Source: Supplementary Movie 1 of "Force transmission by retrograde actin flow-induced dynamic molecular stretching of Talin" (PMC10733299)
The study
The authors use single-molecule speckle microscopy in live Xenopus laevis cells, Talin mutants in knockdown cells, and simulations to ask how Talin, an adaptor that can bind both integrins and actin filaments, connects moving actin to the substrate.

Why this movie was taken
It is part of the first description of how individual Talin molecules behave. A Xenopus XTC cell spreads on glass coated with poly-L-lysine and laminin; under these conditions it forms thin, elongated focal adhesions in its lamellipodia. Green: single-molecule speckles of EGFP-tagged Xenopus Talin1 (EGFP at the N-terminus). Red: mPlum-paxillin, marking focal adhesions; this is one still image taken before the Talin imaging and overlaid on the movie, so red does not report changes over time. Single panel. The legend states one image every 2 s for 120 s, but this file has 31 frames, so the interval between its frames is uncertain. No clock is printed. Scale bar 5 µm.

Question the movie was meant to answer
How do individual Talin1 molecules behave over time in lamellipodia, inside and outside focal adhesions?

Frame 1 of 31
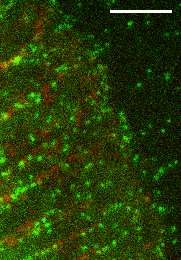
The thin front of this spreading XTC cell is a clutch system: actin polymerises at the edge and, as known from other work, flows back toward the cell body, while integrins hold laminin on the glass. Talin can bridge the two, its N-terminal head binding integrin tails and its rod binding actin filaments. A molecule held by integrin should stay put, one held only by actin should ride rearward, and one gripping both would be pulled between a fixed and a moving partner. The movie tests which of these individual Talin1 molecules do, and for how long.

Here the lamellipodium fans out from the cell body, with paxillin marking slender adhesions that run back from near the margin, roughly along the expected direction of flow. EGFP-Talin1 appears as sparse speckles, because only molecules bound long enough during the exposure form a spot; freely diffusing ones blur into haze. Some speckles line up along adhesions, crowded enough in one to merge into a streak, but many lie between adhesions and close to the leading edge. Talin is therefore apparently bound outside mature adhesions too, though one frame cannot say to what. The spots beyond the cell are probably fluorescent material on the glass, and can serve as stationary references if they hold still.

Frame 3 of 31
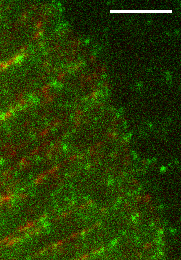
Talin1 molecules are exchanging on and off their binding sites within a single frame interval, while others persist. The clearest loss is in the adhesion where speckles had merged into a streak: by frame 2 its middle has largely emptied, leaving signal at both ends, while neighbouring speckles and the spots on the glass are still sharp. Talin there has probably unbound, although bleaching of EGFP would look the same. The dense speckle at the front of the uppermost long adhesion keeps its place through all three frames, as expected if integrin holds it. New speckles also appear in frame 2 between adhesions.

The general fading in frame 3 is not mass Talin release: the spots on the glass blur as well, so focus has probably slipped. Even so, speckles that can be followed already lean one way. Of 37, 16 shift at least 0.08 µm toward the cell body and only 3 toward the margin, while 11 hardly move. In the cluster beside a lower adhesion, several members shift rearward by about 0.15 µm. This is the first sign that some Talin rides the actin flow while some is anchored.

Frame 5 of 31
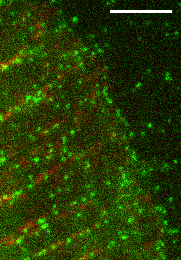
With focus recovered, Talin1 separates into a moving and a stationary population. Of 28 speckles behind the margin that can be followed, 19 shift toward the cell body, typically by about 0.14 µm, 4 hardly move and only 2 go the other way. Such a shared direction is what Talin riding actin flow would give. One speckle between adhesions in mid-lamellipodium holds its place, so something fixed, probably integrin, can hold Talin outside a mature adhesion too.

Adhesions contain both kinds of behaviour. In the cluster beside the lower adhesion most members persist while creeping rearward by 0.1 to 0.2 µm, yet one next to them stays put. A speckle near the front of the second long adhesion also moves rearward, and the uppermost one's dense front speckle dims in place, consistent with turnover at an anchored site. Talin signal also lines the cell margin in frame 4 and breaks into separate speckles by frame 5; brief binding at the edge or a passing change in edge height could explain it.

The brightest spot outside the cell vanishes in frame 5 while others sharpen, a reminder that disappearance alone does not prove unbinding.

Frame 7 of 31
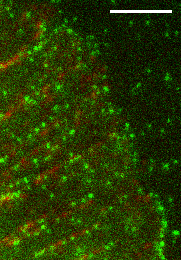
Talin1 behind the edge now clearly shows two kinds of motion. Of 56 speckles that can be followed, 34 move toward the cell body, typically by about 0.14 µm over the two intervals, and only one moves the opposite way, while 17 stay as still as the spots on the glass. Riders and stationary molecules occur both in and between adhesions, so actin is probably carrying one population past sites that hold the other.

In adhesions, the uppermost shaft loses most of its Talin, and the second keeps one speckle as its neighbour disappears. The survivor is itself travelling rearward along the adhesion, so residence in an adhesion does not mean that Talin is immobile there. The losses fit molecules exchanging individually, though bleaching remains possible.

At the edge, Talin binding is redistributed. Along the lower margin a cluster in frame 6 becomes a nearly continuous row by frame 7, while a diffuse patch farther up, just inside the edge, is gone by frame 6. Opposite changes in neighbouring stretches argue against a focus shift of the whole field. Talin may be joining new integrin contacts or edge actin there, though a local lift or ruffle could also do this; the edge does not clearly advance.

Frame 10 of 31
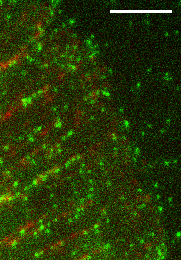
Talin1 can load onto an adhesion very quickly: in mid-lamellipodium, one paxillin-marked shaft carries little more than a speckle at its side through frame 9, then carries Talin along most of its length in frame 10. Bleaching cannot produce a gain, and neighbouring speckles do not all brighten, so several molecules have probably bound within one frame interval, perhaps to integrins already clustered there; a molecule sliding along the shaft during the exposure is less likely but possible. Talin just ahead of this shaft persists meanwhile, yet it creeps about 0.3 µm toward the cell body, while the streak in the adhesion nearer the cell body remains.

This creep is general. From frame 7 to 10, 22 of 46 followed speckles move rearward, typically by 0.2 µm, none moves clearly toward the margin, and 18 hold their place. A faint speckle below the loading shaft is among the fixed ones; it is as steady as the spots on the glass, so it may be anchored Talin or fluorescent material beneath the cell.

At the lower margin, binding is short-lived: the row breaks up in frame 8, leaving mainly a cluster at its lower end by frame 10, more like transient edge contacts or ruffling than lasting adhesion assembly. A faint thread reaches outward from the margin in frame 9, so some spots I assigned to the glass may lie on a thin cell process.

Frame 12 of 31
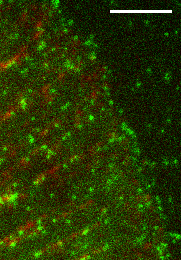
The rapid Talin1 loading of the mid-lamellipodial adhesion proves brief: its middle empties by frame 11, leaving bare paxillin-marked shaft, and its front is bare by frame 12 while the rear end stays occupied. Sites there probably bind Talin for very different times, though bleaching could contribute to the losses. The adhesion nearer the cell body gains Talin by frame 12, so neighbouring adhesions exchange it independently.

Outside adhesions, a speckle near the front, faint at first, becomes bright by frame 12 almost without moving, as if Talin were accumulating at an anchored site. Around it the rearward procession continues: 21 of 45 followed speckles move toward the cell body, typically by about 0.13 µm, against 2 the other way and 14 that stay put. Single steps are close to localisation error, but their shared direction is not, and it fits Talin carried by actin, or slipping between actin and integrin.

At the edge, Talin rows appear at separate stretches and fade within a frame or so, again favouring transient contacts or ruffling. The outward thread persists, supporting a thin process.

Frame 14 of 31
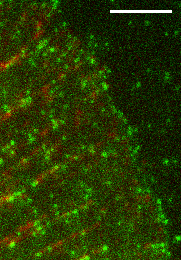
Talin1 now refills an adhesion it had recently left. In the mid-lamellipodial adhesion, speckles reappear along the bare shaft in frame 13 and fill much of its front half by frame 14, while its middle gains less and Talin at the rear end persists. Loading, loss and reloading within a few frames suggests that the integrin platform remains while individual Talins come and go; the paxillin still cannot show whether the adhesion itself changes. Speckles at the front of the shaft creep rearward, so some Talin may be delivered along the adhesion by actin as well as bound directly from the cytosol. A neighbouring lower adhesion also gains Talin along its shaft, while the streak nearer the cell body thins, so exchange again looks local rather than cell-wide.

Outside adhesions, the bright speckle near the front dims in frame 13 without moving and is lost by frame 14. That Talin was therefore probably held, then released in steps or bleached. Others behave as riders: about half of the followed speckles move toward the cell body by roughly 0.15 µm, while nearly a third keep their places.

At the edge, one Talin row dissolves as others form along neighbouring stretches, without clear advance, consistent with short-lived contacts or ruffling.

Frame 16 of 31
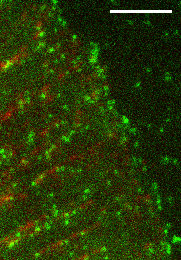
Talin1 turnover continues site by site while the adhesions keep their ability to rebind it. In the mid-lamellipodial adhesion, the newly refilled front half empties again by frame 15, yet Talin near its rear end remains, so this rear signal has now outlasted two rounds of loading and loss farther forward. The adhesion nearer the cell body holds its Talin through frame 15 and loses most of it by frame 16, just as the uppermost one gains Talin toward its rear. Bleaching or focus cannot explain such opposite changes.

Outside adhesions, lifetimes also differ widely: a bright speckle near the front disappears within one interval, while a faint one in mid-lamellipodium builds up almost in place, probably as more Talin joins an anchored site. Carriage by actin continues beside them. Of 47 followed speckles, 20 move toward the cell body, typically by about 0.14 µm, against 4 toward the margin, and 17 hold still; half of the riders lie on paxillin-marked adhesions, so adhesions do not stop all Talin from moving.

At the upper margin, Talin gathers into a dense patch by frame 16. This may be a new edge contact or a small protrusion or ruffle; its persistence will help distinguish them.

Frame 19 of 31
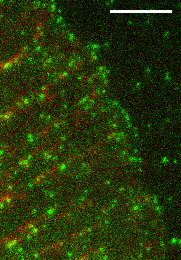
Talin1 occupancy in the mid-lamellipodial adhesion now reverses end to end: the rear Talin survives through frame 18, edging slightly rearward, but is faint by frame 19, while a speckle at the front brightens and stays put. The rear end therefore held Talin longer, not permanently. The front signal cannot have come from the rear, since carriage by actin goes the other way; more Talin has probably joined a site there, from the cytosol or from flow arriving ahead of it. The second long adhesion gains Talin at its rear by frame 17 and keeps it, so other adhesions still load independently.

Between adhesions, one mid-lamellipodial speckle holds its place through all four frames, a sign of fixed anchorage outside paxillin-rich sites unless it is fluorescent material beneath the cell. More than half of the followed speckles do the opposite, moving toward the cell body by about 0.2 µm, and none moves clearly toward the margin. At the front of a lower adhesion, signal ends about 0.5 µm nearer the cell body, faster than most riders, so quick carriage or replacement by a neighbour are both possible.

The dense patch at the upper margin shrinks and splits over these frames. It outlasts most edge rows, yet seems more like a short-lived contact or ruffle than a maturing adhesion.

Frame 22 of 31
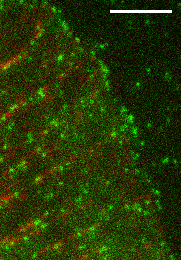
Talin1 shows both anchorage and rearward carriage here. Between adhesions, one mid-lamellipodial speckle, probably the one noted before, still holds its place through frame 22, while another bright speckle appears behind the upper margin in frame 20 and then moves no more than about 0.1 µm. Both fit Talin held by a fixed partner, probably integrin. In contrast, 16 of 28 followed speckles move toward the cell body, typically by about 0.2 µm over the three intervals, and none moves clearly toward the margin. The rearward run at the front of a lower adhesion continues as its bright speckle dims. Actin is the likely carrier, perhaps dragging some molecules against a slipping anchor.

In the mid-lamellipodial adhesion, the front speckle fades by frame 20 as the rear part regains Talin and keeps it. This signal starts about half a micrometre ahead of where the earlier rear speckle was lost, so it is fresh binding, not the same molecule returning. Opposite changes within one adhesion favour local rebinding over bleaching or focus.

Edge rows keep reorganising without clear advance, but one upper patch persists through all four frames, so some edge contacts may last longer than I suggested.

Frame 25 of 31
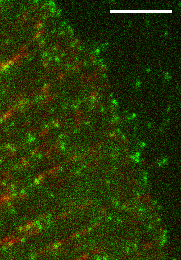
Talin1 now builds up almost in place at the cell edge, where a weakly occupied stretch of the mid margin fills step by step into a bright cluster by frame 25, just behind an edge speckle that holds still throughout. Bleaching cannot cause this gain; several Talins have probably joined a fixed edge contact, though a small ruffle could also do so. The neighbouring cluster farther up largely disperses and the upper edge patch fades, so the edge contacts remain mostly temporary.

Between adhesions, a mid-lamellipodial speckle stays fixed and ends brighter, again suggesting anchorage. The bright one behind the upper margin holds through frame 24, then dims among new neighbours. Elsewhere 12 of 20 followed speckles move toward the cell body by roughly 0.2 µm and only one goes the other way, so carriage by actin continues beside these fixed sites.

In adhesions, the uppermost gains Talin at its rear, strongest in frame 24, while its front empties; the second loses its front cluster. The mid-lamellipodial adhesion keeps Talin in its rear part, creeping about 0.1 µm rearward, while speckles farther forward come and go. Talin thus keeps rebinding locally, with no shared change across adhesions.

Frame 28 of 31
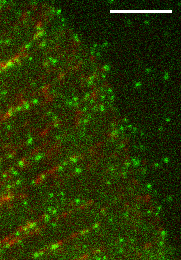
Talin1 at the cell edge lets go as quickly as it gathered: the mid-margin cluster mostly disperses by frame 26, and only a smaller spot re-forms nearby by frame 28. An upper edge patch likewise brightens in frame 26 and then breaks up. The build-up I described was therefore a transient contact or ruffle, not a maturing adhesion.

In the mid-lamellipodial adhesion, Talin binds toward the front from frame 27 while the signal in its rear part weakens and slides about 0.3 µm toward the cell body, so that Talin is being carried out of the shaft as well as lost. A speckle at the front of the second long adhesion persists from frame 26 to 28 and moves roughly 0.2 µm the same way. Nearly half of the followed speckles share this direction and none opposes it clearly, so actin is probably carrying them, in some cases against a slipping anchor. Between adhesions, the mid-lamellipodial speckle still nearly holds its place, though it brightens and dims.

Many separate speckles appear behind the margin in frame 28, but the spots on the glass also sharpen, so better focus probably explains part of this apparent gain.

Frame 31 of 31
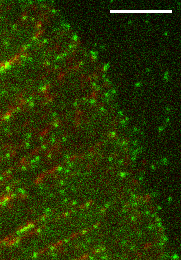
Talin1 is still reloading adhesions as the movie ends. By frame 30, Talin fills a bright streak in the upper of the paired lower adhesions and another in the adhesion nearer the cell body; both remain, somewhat weaker, in frame 31. The mid-lamellipodial adhesion meanwhile loses the Talin in its rear part, keeping mainly a front speckle that hardly moves. Binding and release therefore remain local, even if some losses are bleaching.

A speckle at the upper margin stays within about 0.1 µm through all four frames while its neighbours reorganise, suggesting fixed anchorage even at the edge. At the front of the second long adhesion, Talin signal continues rearward by roughly 0.3 to 0.4 µm, though it weakens.

Overall, Talin1 behaves as two populations side by side. Of 137 speckles behind the edge that last at least five frames, about half move toward the cell body, typically by 60 nm per frame, more than a third stay put, and almost none moves forward. The proportions are similar in and between adhesions, whereas lasting speckles at the edge itself are mostly stationary. The shared direction points to carriage by flowing actin, and stillness to a fixed partner such as integrin, but these frames cannot identify each partner or reveal force directly.

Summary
Talin1 can link laminin-bound integrins to actin flowing rearward from the lamellipodial edge. Here it does two things side by side: some molecules ride toward the cell body, others stay put, and both kinds exchange rapidly. If the 31 frames span the stated 120 s, they are about 4 s apart; at 2 s apart, all times below halve and speeds double.

From the first frames to the last, about half of the speckles that persist for five frames or more behind the edge move rearward, typically 60 nm per frame (~15 nm/s), more than a third hardly move, and almost none goes forward. Spots on the glass stay still throughout. Riders travel along adhesions as well as between them; one beside a lower adhesion covers more than 1 µm in frames 1–21 (~0–80 s).

Adhesions also load and unload. The mid-lamellipodial adhesion filled at frame 10 (~36 s), emptied in its middle at frame 11 (~40 s), refilled mainly at its front at frames 13–14 (~48–52 s) and emptied there at frame 15 (~56 s). Its rear lost its Talin near frame 19 (~72 s), regained some at frame 20 (~76 s), and lost it again by frame 31 (~120 s) as that Talin slid rearward. Other adhesions changed independently. Talin gathered repeatedly along the edge but usually dispersed within a few frames, without clear edge advance.

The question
Largely answered for motion, only partly for lifetime. Individual Talin1 molecules divide into a rearward-moving and a stationary population, in similar proportions inside and outside paxillin-marked adhesions, while lasting speckles at the edge are mostly stationary. The moving class fits carriage by actin: other work puts XTC flow at about 50 nm/s, and modelling of strong adhesion lowers it to about 15 nm/s (PMC8553091). In the study's companion movie, nearly all actin speckles flow, at about 80 nm per frame, while Talin again splits into still molecules and riders, the riders somewhat slower at about 60 nm. The stationary class is probably held by integrin, though a few speckles that never move may be fluorescent material under the cell. The movie does not settle binding partners, true lifetimes or exact speed, because of crowding, bleaching, focus changes and the uncertain interval. The still paxillin image cannot exclude newly formed adhesions.

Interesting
First, riders and stationary Talins lie close together, even within one adhesion. Being in an adhesion therefore does not decide whether Talin is anchored; the molecule's own state, perhaps integrin-bound, actin-bound or both, may. Riders slower than actin could be slipping between the two. I am confident of the two classes, less so of the slip. Tracking integrin-binding-deficient and actin-binding-deficient Talin alongside labelled actin would test it.

Second, Talin filled much of one adhesion within a frame interval at frame 10 and part of it again at frames 13–14. Binding may be cooperative, or integrin activation may come in local pulses. I am moderately sure of the gains, but not that they are more than chance. Comparing arrival times with a random-binding model, alongside a live active-integrin marker, would test this.

Third, Talin rows formed and dispersed along the edge (frames 7, 22–26). They could be trial integrin contacts that rarely mature, or ruffles. My confidence in contacts is low. Simultaneous TIRF, a membrane marker and interference reflection would separate them; integrin-binding-deficient Talin should lose true contacts.

